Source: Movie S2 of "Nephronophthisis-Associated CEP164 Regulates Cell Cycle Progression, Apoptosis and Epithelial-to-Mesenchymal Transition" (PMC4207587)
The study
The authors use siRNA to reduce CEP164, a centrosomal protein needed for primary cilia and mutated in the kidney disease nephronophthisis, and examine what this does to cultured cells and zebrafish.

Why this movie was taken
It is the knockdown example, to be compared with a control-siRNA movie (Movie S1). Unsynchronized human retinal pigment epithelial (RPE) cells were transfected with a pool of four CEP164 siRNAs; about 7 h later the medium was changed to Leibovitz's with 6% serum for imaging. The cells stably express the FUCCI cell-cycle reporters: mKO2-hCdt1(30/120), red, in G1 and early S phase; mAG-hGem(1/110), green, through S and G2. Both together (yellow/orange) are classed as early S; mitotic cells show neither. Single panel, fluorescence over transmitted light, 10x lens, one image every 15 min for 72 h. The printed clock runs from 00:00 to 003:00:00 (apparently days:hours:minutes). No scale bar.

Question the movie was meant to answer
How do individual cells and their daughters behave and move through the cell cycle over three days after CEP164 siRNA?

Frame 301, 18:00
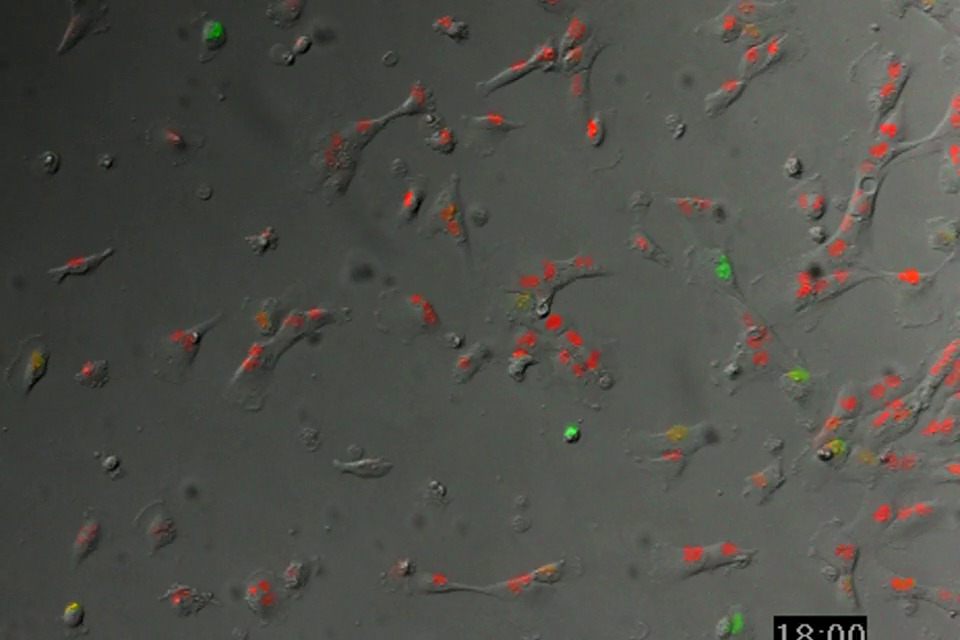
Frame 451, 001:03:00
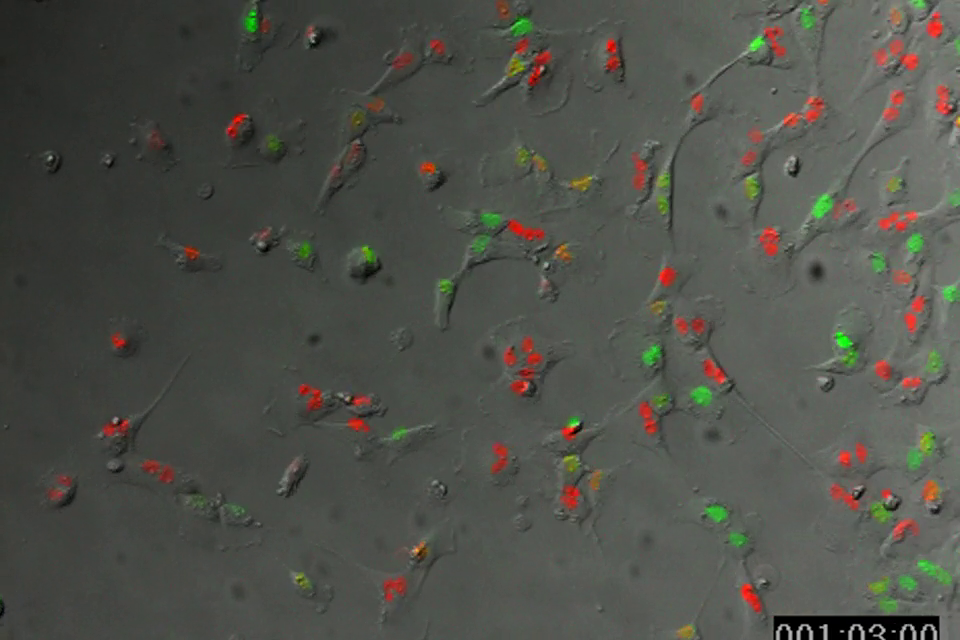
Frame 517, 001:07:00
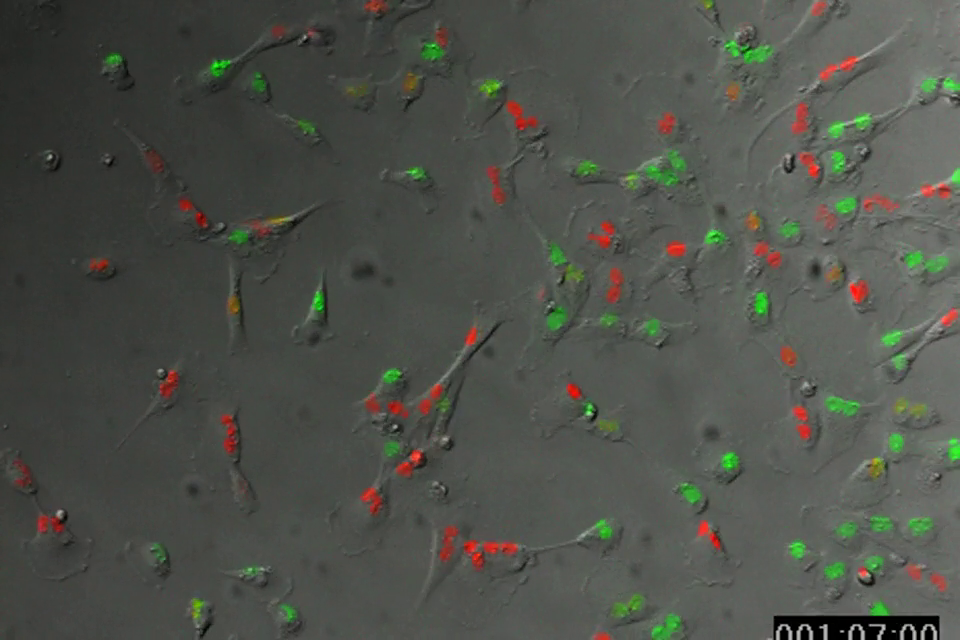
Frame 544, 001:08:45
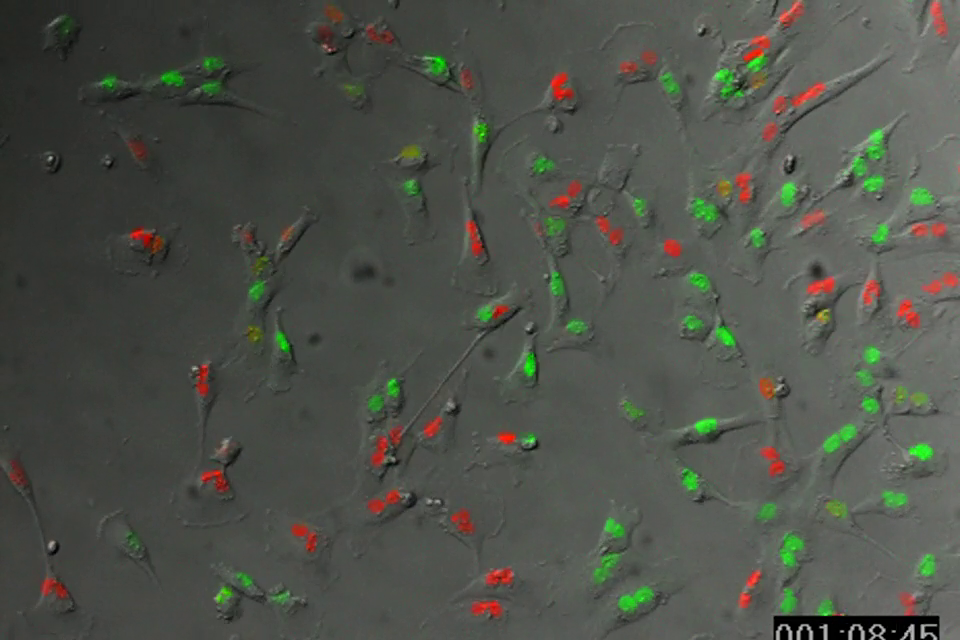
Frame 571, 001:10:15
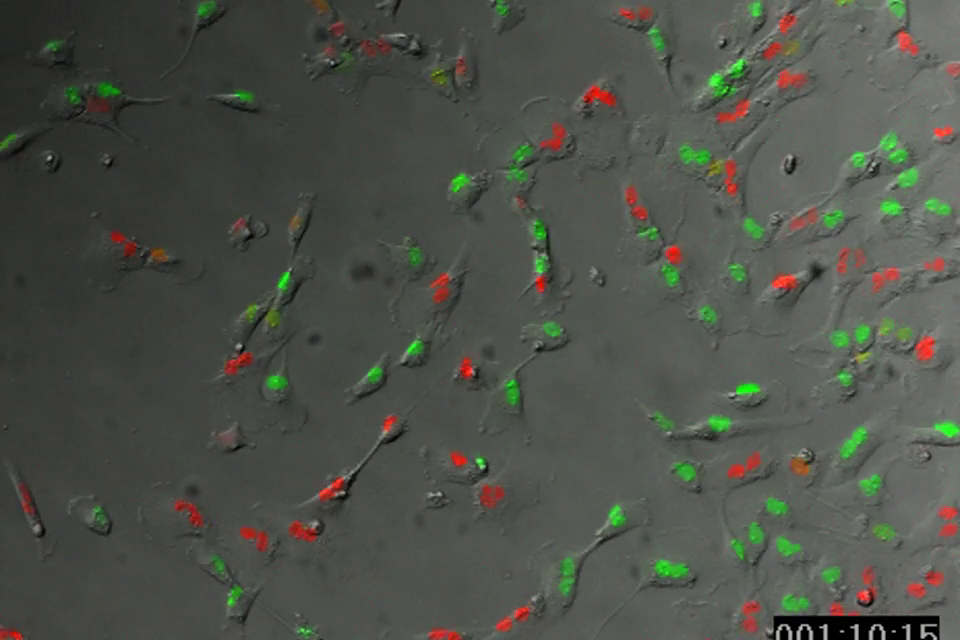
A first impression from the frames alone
Most Cdt1-positive nuclei sit in close pairs, formed before the replication wave. Pairs appear as cells flatten at 12-14 h, share one body through contraction and re-spreading, and persist to 72 h. Earlier counts gave about two thirds of Cdt1-positive nuclei paired at 42 h, about three times chance, with no excess in the control. The background does not mention binucleation. Only one clear mitosis had occurred by the time pairs were visible, so they formed before imaging or by fusion. Only about 7 h had passed since transfection, so CEP164 loss is an uncertain cause. If general, pre-existing tetraploid cells would shape the culture's cell-cycle behaviour.

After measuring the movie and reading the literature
Many knockdown-movie cells start with two nuclei
In one CEP164-knockdown movie, somewhere between one in ten and four in ten cells already have two nuclei before DNA copying starts, and paired nuclei are then seen in S/G2 far less often than isolated ones; the cause is untested, because the only control movie starts from a different culture state.

Cause and ploidy cannot be tested here: the movie has no DNA or membrane label, the plating period was not filmed, and the one control movie starts spread, denser and mostly green. What follows concerns one knockdown movie.

When it opens the cells are round and almost all red, i.e. in G1. As they spread, many prove to hold two nuclei. At frame 241, 28 matched red pairs lie among 100 nuclei. That is 28 of about 72 cells, or about 16 pairs after removing the number expected from shuffled positions. So a minority of cells, between one in ten and four in ten, are binucleate; 'most' applies only to red nuclei, safely only in mid-movie. Partners match in red brightness far better than random nuclei, and in mid-movie 23 of 25 pairs share a colour state where 12 are expected. They turn and slide apart within one outline. Against this, the total pair count only just exceeds its null at frames 201, 401 and 501, and does not at 1101.

Divisions during filming cannot supply the pairs: six green objects were detected before frame 241. I traced two round cells opening into two nuclei, one clearly. Failed cytokinesis and earlier fusion cannot be told apart.

A likely but untested source is the plating. Cells were seeded without serum and given it when imaging began. Cells that cannot spread are known to stall in G1 and at cytokinesis, and some become binucleate. The control, nominally treated alike, speaks against this. CEP164 loss 7 h after transfection is not excluded.

Later, isolated nuclei turn green much more often than pairs: 0.71 against 0.24 at frames 601-701. Red pairs stay near 17-20 per frame while single cells leave the red pool, so pairs look commoner among red nuclei. The block is leaky, since yellow and green pairs are seen, and no pair was followed beyond 16.9 h. A lasting arrest of individual cells, and persistence of given pairs to 72 h, are therefore not shown.

The parts of the paper I read and Figures 1, 2, 3 and S1 do not report this. The nearest paper opened is PMC3741384. What remains new is modest: binucleates are common in this published movie and under-represented in S/G2, a possible confounder of the phase lengths compared. Counting nuclei per cell before transfection and in matched controls would settle it.

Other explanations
1. Fusion at or before plating as the main source (about 15%). For: common cytoplasm would equalise brightness; clustered cells come together while spreading. Against: two traced round cells already hold two nuclei. Fusion before the movie is not excluded.
2. CEP164 loss causing cytokinesis failure (about 15%). For: pairs only in the knockdown movie. Against: only 7 h since transfection and cells already in G1. Not excluded.
3. Stock or well difference (about 25%). For: the two wells differ from frame 1. No direct evidence.
4. Bilobed nuclei or splitting by the segmentation (under 10% for most pairs). Clear gaps, rotating partners. True of some detections.
5. Neighbouring mononucleate cells (under 10% as the whole explanation, but part of every count). The jitter null gives 9-21 chance pairs per frame, so this must dilute the counts.
6. Tracking bias behind the fate claim. Tracker: 0 S-entries in 229 red pair-hours, 34 in 445 single-hours; green pairs show it misses changes, so I do not use it as a rate. The population ratio may miss green binucleates whose nuclei drift apart.

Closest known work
Nearest, opened at keyword passages: PMC3741384. Cells kept in suspension stall in G1 and at cytokinesis; after re-attachment about 19% became binucleate vs 9% of freshly plated mitotic GD25 cells. Same: poor adhesion, then re-spreading, gives binucleates. Different: mouse cells, suspension, no FUCCI, no CEP164.
PMC4571092 (opened at keyword passages): human dermal fibroblasts become binucleate on soft gels (about 23%) or with integrin beta-1 siRNA (about 26%).
PMC6702736 (abstract opening only): detached BJ fibroblasts, some binucleate after re-adhesion.
PMC5287111 (abstract opening only): disrupted cytokinesis leads to PIDDosome/p53/p21 arrest.
PMC554097 (abstract opening, and a keyword search without a match): argues that failed cytokinesis alone does not arrest cells, which goes against a strict G1 block.
Arrest of tetraploid RPE-1 cells through Hippo/LATS2 is from memory; my searches did not return it.
Left as new: only that binucleates are common in this published RPE-FUCCI knockdown movie and are under-represented among green nuclei. No paper joining CEP164 knockdown with binucleation was found.

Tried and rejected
Linking single nuclei: only 12 co-travelling pairs, since nuclei move and merge; replaced by linking pair centroids. Pair S-entry rate (0 in 229 h): rejected, tracker misses changes of state. One pair track reads green then red (653-825), which may be a link error or a division; not used. Nuclear area as a ploidy measure: rejected, 'single' red nuclei at 601-901 are larger (348 vs 244 px at 601) and probably include merged pairs. Brightness of persistent pairs vs singles: no difference at 301, 601, 701 and 901, pairs dimmer at 801, brighter at 501 and from 1001 on, so no steady accumulation is claimed. Control as a matched negative: rejected, different start state. The 'one clear mitosis' was not recounted.

